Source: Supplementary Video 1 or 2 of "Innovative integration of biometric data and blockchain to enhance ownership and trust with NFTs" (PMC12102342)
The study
The authors collect cells from the urine of healthy human donors, reprogram them into induced pluripotent stem cells (iPSCs) by electroporating plasmids carrying reprogramming factors, and differentiate the iPSCs towards cardiomyocytes with a GSK3 inhibitor (CHIR 99021) followed by a Wnt inhibitor (IWP2). Images and data from the cells are then used to make digital tokens (NFTs).

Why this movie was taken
To check the living cells at the end of the differentiation protocol, using the video function of a microscope. It is a single greyscale transmitted-light view (it looks like phase contrast; the paper does not say), with no fluorescent marker and no described treatment during filming. The day of differentiation, magnification, frame interval and scale are not given, and no clock or scale bar is printed. The paper does not label the individual structures in the field.

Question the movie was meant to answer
What activity, if any, do the differentiated cells show in culture, and which parts of the field show it?

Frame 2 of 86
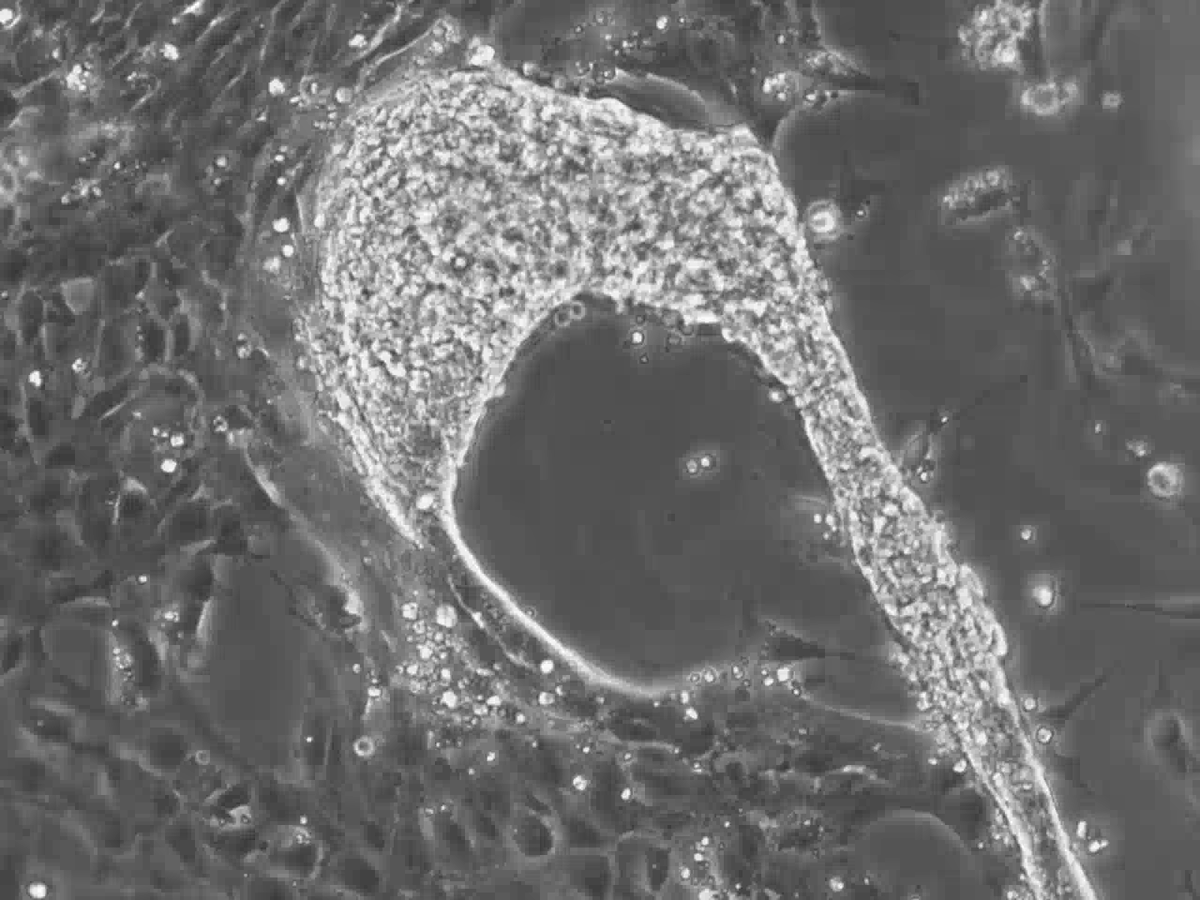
The culture has sorted into a thick, crowded strand of tissue beside a thin sheet of flat cells. The strand is a broad mass that arches around a nearly cell-free space and narrows into a cable, and it is so many cells deep that single outlines are lost in bright, granular texture. Flat cells spread along one side and below it, probably non-myocytes such as stromal or epithelial-like cells, while the other side is sparsely populated. Bright round bodies are probably dead or detached cells, common after this protocol.

In such protocols, CHIR 99021 activates Wnt signalling to induce mesoderm, then IWP2 blocks Wnt secretion to favour cardiac fate. Immature iPSC-cardiomyocytes typically fire spontaneously: each action potential admits calcium, the sarcoplasmic reticulum may release more, and calcium binding to troponin lets myosin shorten the sarcomeres. Gap junctions carry excitation between cells, so a strand can beat as one.

The movie asks whether that happens here, and where. The strand is the likeliest cardiac tissue, but identity is unproven without a marker. Its smooth concave inner edge and taut, thin margin suggest tension between anchor points, which non-muscle actomyosin could also produce. One frame cannot show whether it is relaxed, contracting or quiescent.

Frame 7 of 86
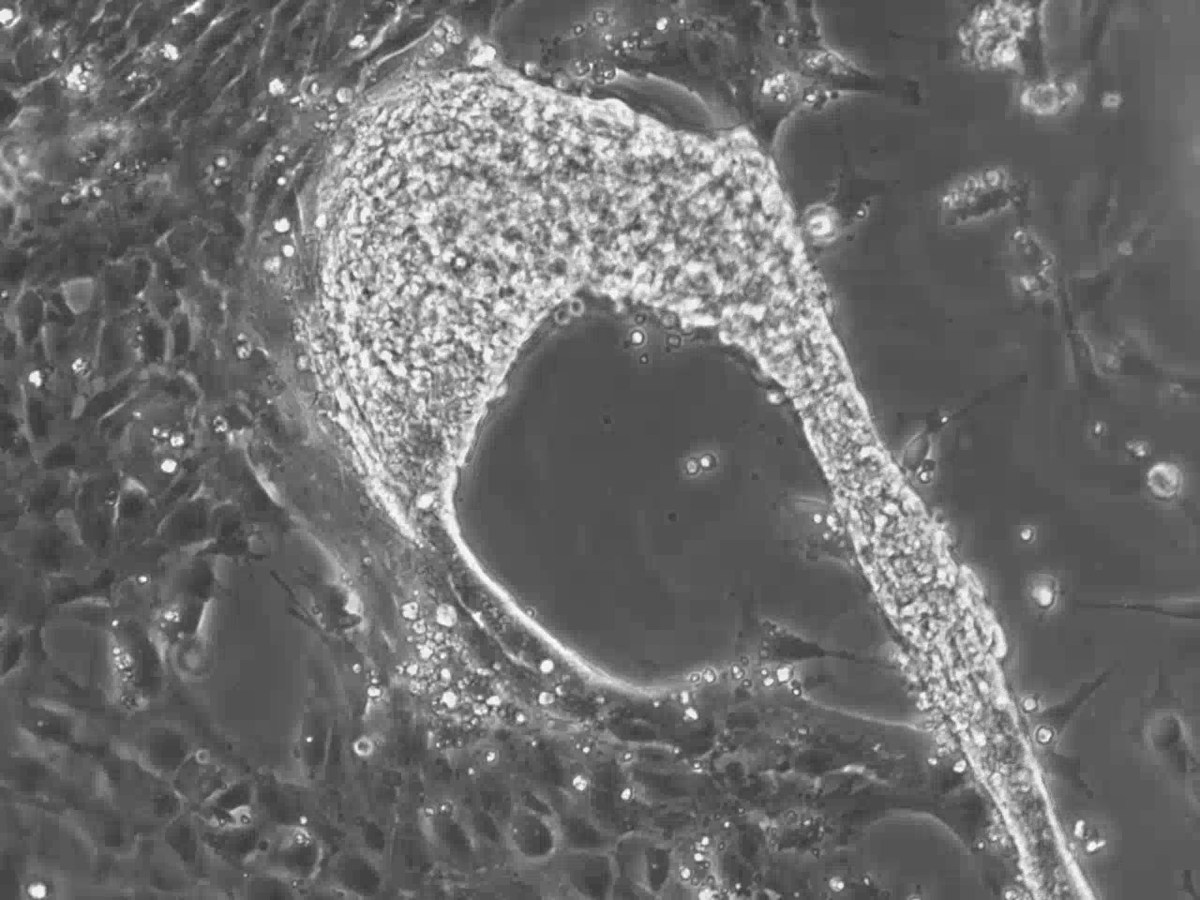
The strand rests through frame 6 and then begins to contract within a single frame, and far more tissue takes part than the shoulder alone. At the shoulder, where the broad mass bends into the cable, the round body on the outer flank shifts in and down by about a tenth of its own diameter and the granular texture smears. The attached bodies at the crest of the arch lift, the far half of the mass edges toward the shoulder, and the lower cable swings sideways. The flat sheet and the cells in the sparse area hold position, so this is tissue movement rather than a shift of the stage or culture.

A sudden start after rest fits excitation-triggered sarcomere shortening better than slow non-muscle tension or cell migration, which would build up gradually. Parts moving in different directions within one frame suggest tissue drawing together, although some of it is probably pulled by neighbours. The displacement has not yet reversed; a return to the resting outline and a repeat would be needed to call it a beat.

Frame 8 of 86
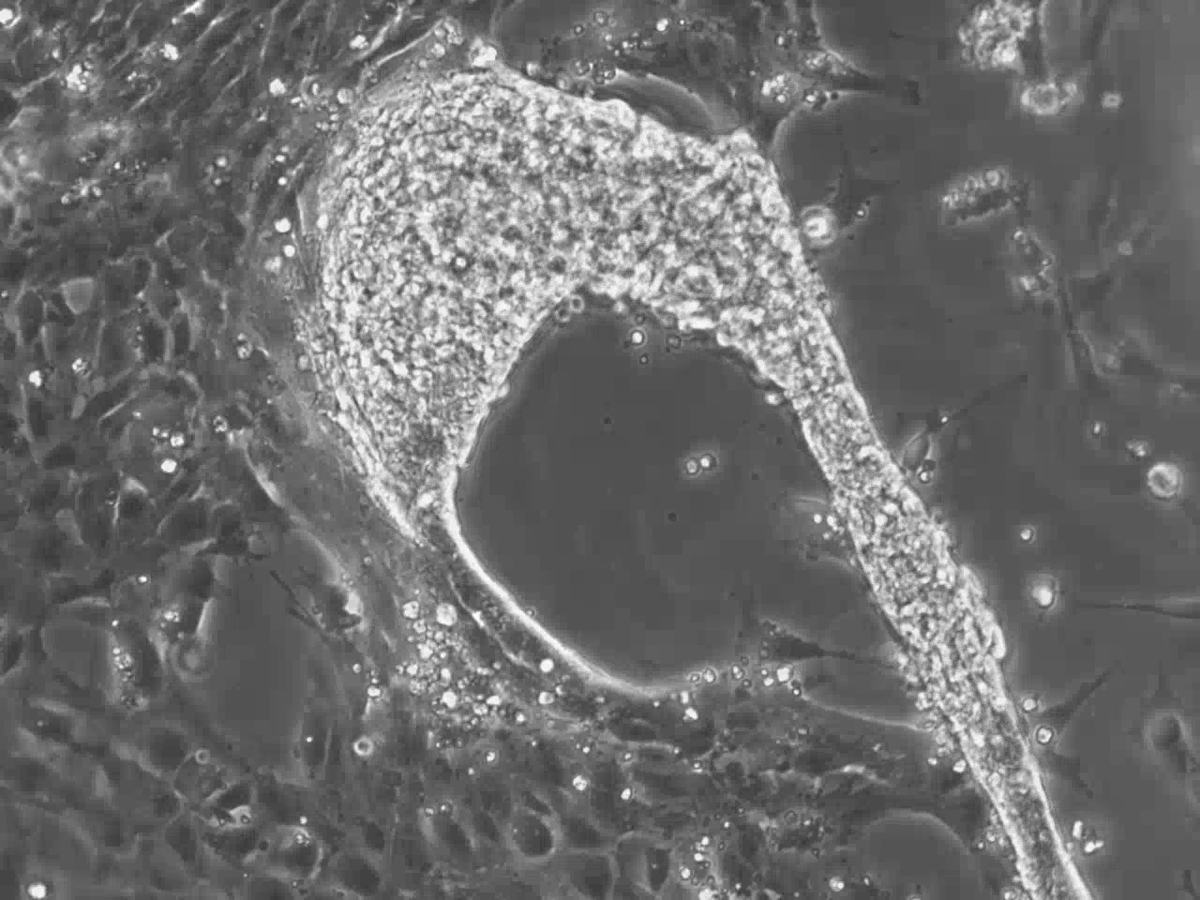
The strand keeps contracting and is now close to full shortening. The round body on the shoulder's outer flank has moved by about a sixth of its diameter, in the same direction as at onset, and the outer corner drops further. The crest of the arch lifts, the far half of the mass moves toward the shoulder, and the lower cable sways further, while the middle of the cable hardly moves. The taut band that borders the clearing is also drawn up slightly toward the mass. The flat sheet holds still, which again argues against stage drift.

Sustained travel across successive frames, in opposite directions at the crest and shoulder, makes this a real mechanical event. It fits the rising phase of a twitch, in which calcium-activated myosin is still shortening sarcomeres against anchored tissue, though calcium and sarcomeres are not visible here. No recoil has appeared, so a complete beat and its rhythm remain unproven.

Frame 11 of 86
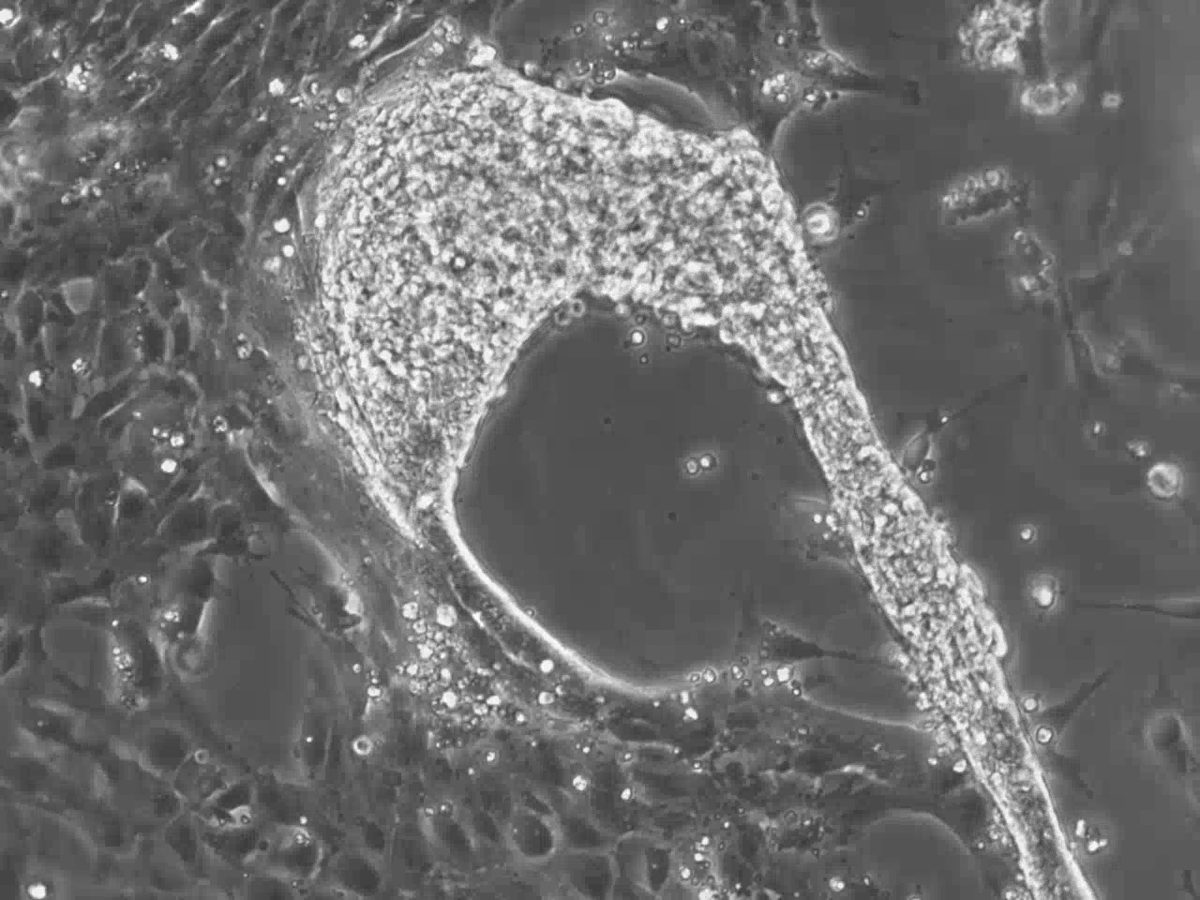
The strand stops contracting and begins to relax, giving the recoil that was missing earlier. Shortening peaks at frame 9, only slightly beyond frame 8. The round body on the shoulder's outer flank then moves back out and up, and by frame 11 it has recovered more than half of its displacement. The outer corner lifts with it, the crest of the arch sinks toward the clearing, and the far half of the mass moves back outward. The flat cells stay still, so stage drift is unlikely.

A reversal this soon after onset, shared by the shoulder, crest and far side, fits a muscle twitch better than sustained non-muscle tension. In cardiomyocytes generally, SERCA returns calcium to the sarcoplasmic reticulum and the sodium–calcium exchanger exports it; troponin then releases calcium, cross-bridges detach, and elastic elements such as titin and the matrix restore length. None of this is visible here. A full return to rest and a second contraction are still needed to establish rhythmic beating.

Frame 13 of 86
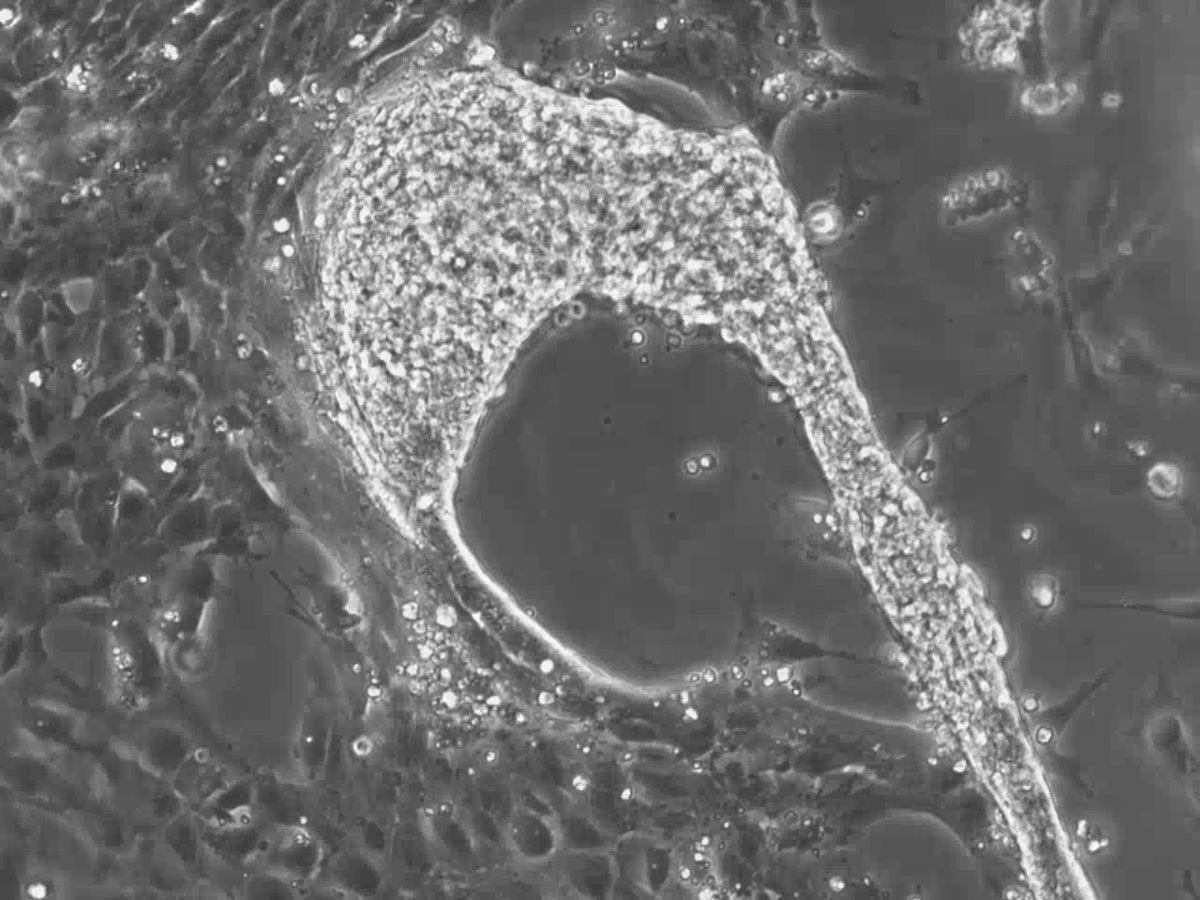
The shoulder keeps relaxing, so the reversal seen earlier is a sustained recoil rather than flicker. The round body on its outer flank travels a little further outward in each of the two steps, and the small body on the inner margin, where the shoulder meets the cable, drifts the same way. The outer corner appears to lift slightly too. The paired bodies in the clearing and the flat cells stay put, so the tissue itself is moving.

Both margins shift outward together, which suggests the shoulder is being carried back by stretched tissue and its attachments as active force fades, more than simply widening. The return is spread over several frames with no sudden jump. In cardiomyocytes generally, relaxation is paced by calcium removal and cross-bridge detachment, and immature iPSC-derived cells often clear calcium slowly; that may apply here but is not visible. One contraction–relaxation cycle is nearly traced; rhythm still requires a second.

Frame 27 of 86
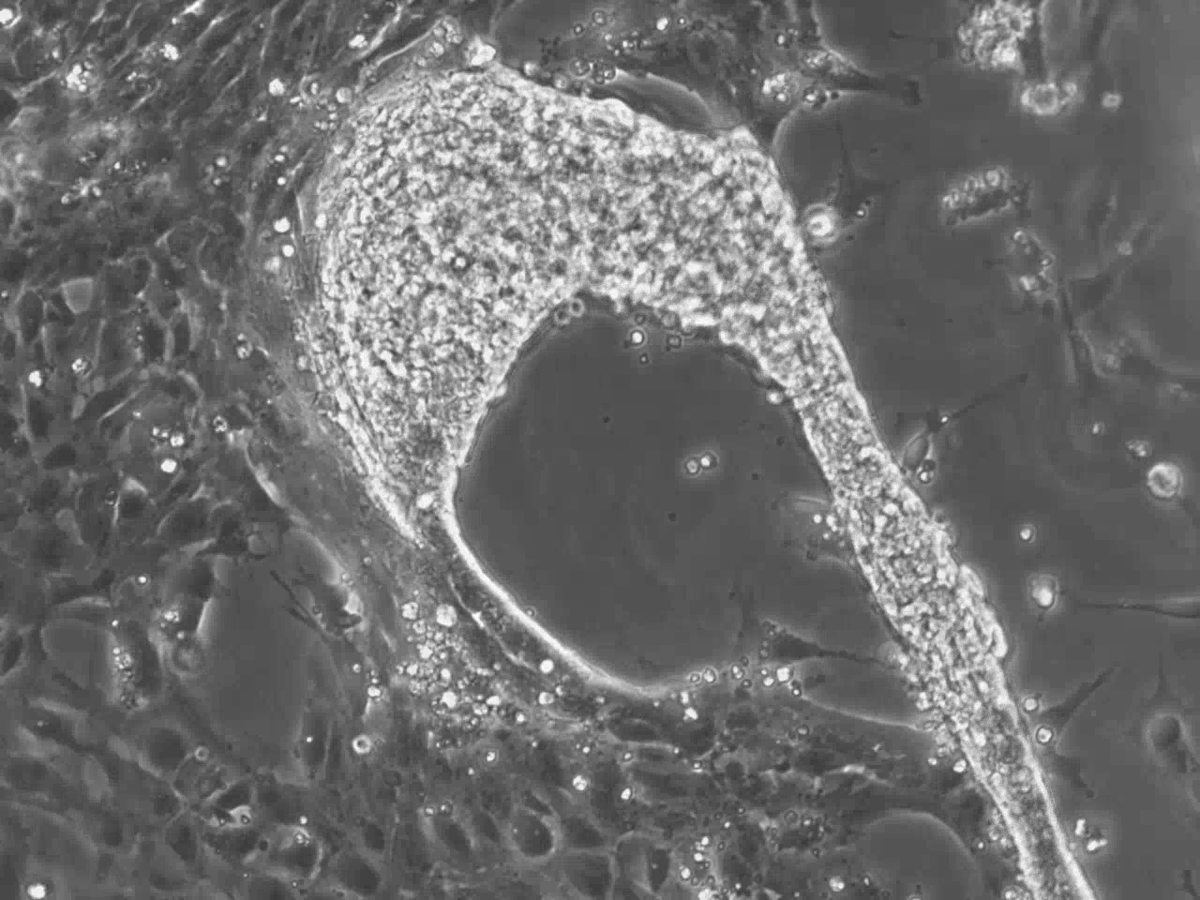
The strand completes its recoil, rests, and then contracts a second time, which is the repeat the earlier notes were waiting for. The round body on the shoulder's flank is back at its resting place by about frame 14, and the rest of the tissue creeps the last small distance over the following frames and holds there through frame 26. By frame 27 the body and the outer corner have moved in and down, the crest of the arch has lifted, the far half of the mass has started toward the shoulder, and the grain has smeared, all as at the first onset. The flat cells stay still.

The same places moving in the same directions after a long rest fits spontaneous beating by cardiomyocyte-like cells much better than migration or steady non-muscle tension. The two onsets lie about 20 frames apart, but one interval cannot show a regular rhythm, and the unknown frame rate prevents a rate in beats per minute. During the rest, pacemaker-type cells probably depolarise slowly toward threshold, as immature iPSC-cardiomyocytes often do; that electrical step is invisible here.

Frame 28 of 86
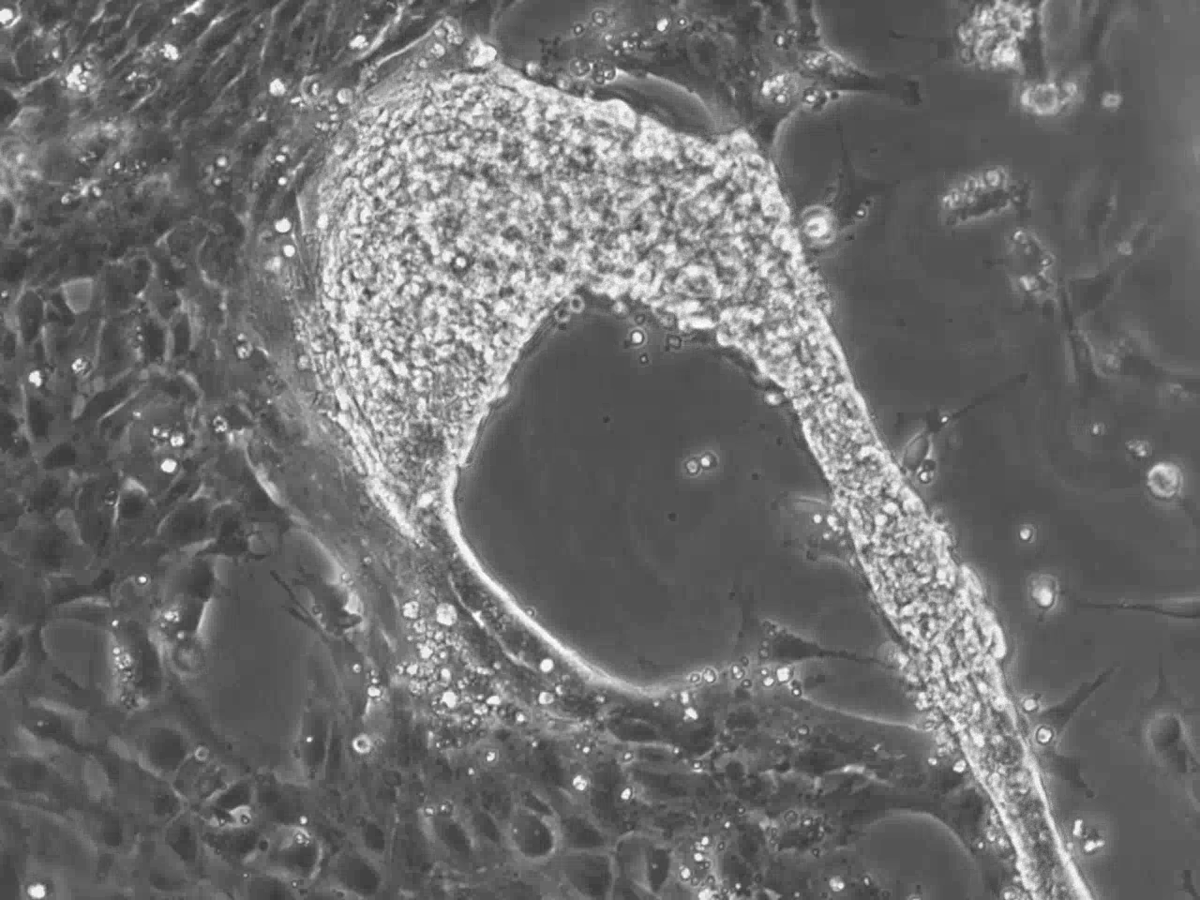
The strand keeps shortening in its second contraction, with the same directions and timing as in the first. The round body on the shoulder's outer flank moves further in and down, and the inner margin at the top of the cable bulges into the clearing. Both edges of the bend therefore sweep the same way, toward the inside of the curve, as a bent strand would if it tightened between its anchored ends. The crest of the arch rises away from the clearing to meet it, and a bright body deep in the mass barely moves.

Small bodies on the far flank also edge toward the mass, a short distance but clearly, opposite to the shoulder. The mass therefore draws together from both sides around a nearly still interior.

A second stroke with matching direction and early course fits excitation spreading through coupled cardiomyocyte-like cells. Which cells generate the force, and which are only pulled, remains unresolved.

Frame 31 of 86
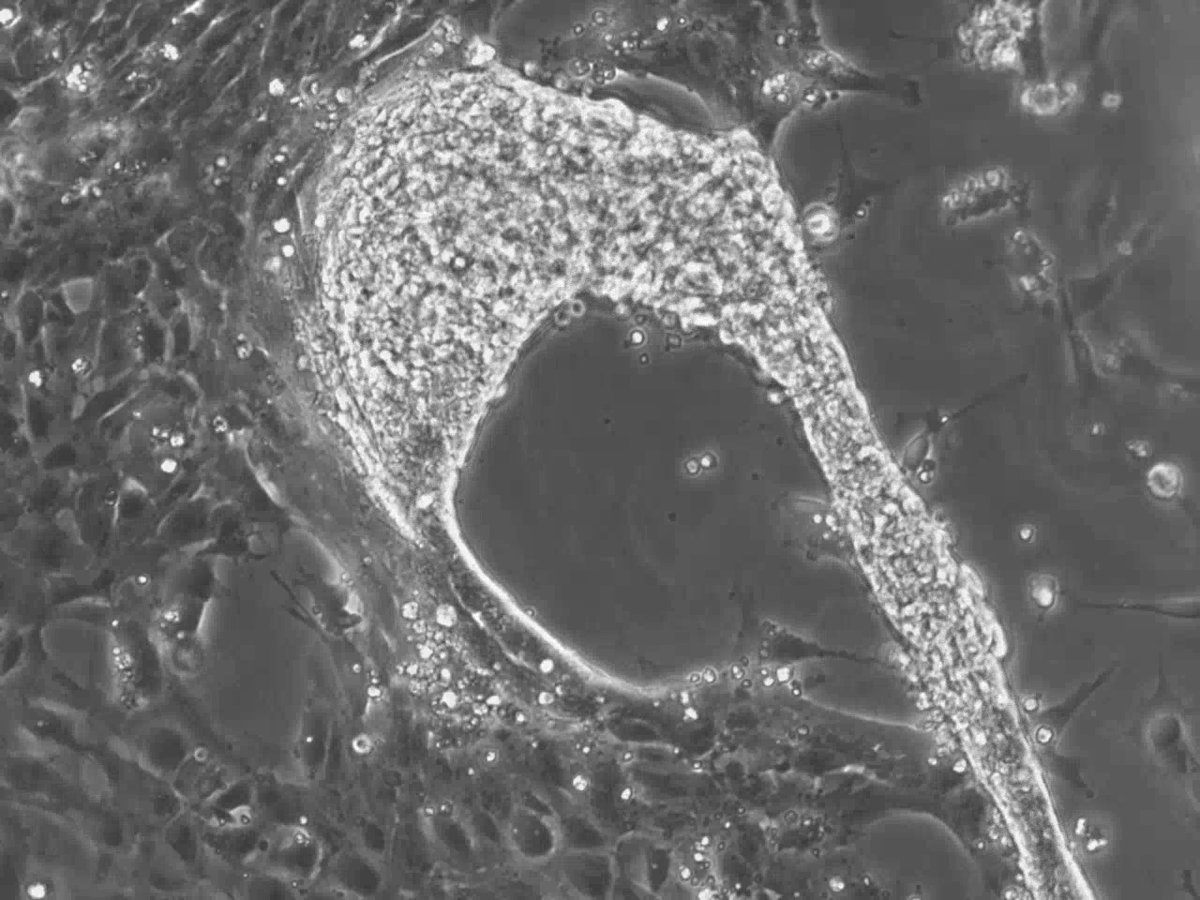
The strand reaches the peak of its second contraction at frame 29 and then relaxes. The round body on the shoulder's outer flank and the small body on the inner margin at the top of the cable move outward together over the next two frames, recovering more than half of their displacement. The crest of the arch sinks and the small bodies on the far flank move away from the mass in the same two frames, and both have gone further toward rest than the shoulder has.

This second cycle follows the first closely: a quick pull over two to three frames, a brief peak, and a reversal about three frames after onset. Such a repeatable time course suggests that each contraction is a stereotyped, all-or-none twitch, as when an action potential sets off a calcium transient of fixed duration. Irregular tugging by non-muscle cells would be unlikely to repeat it so well. The calcium transient itself remains inferred. The far flank's release supports the inward motion seen there as the beat rose.

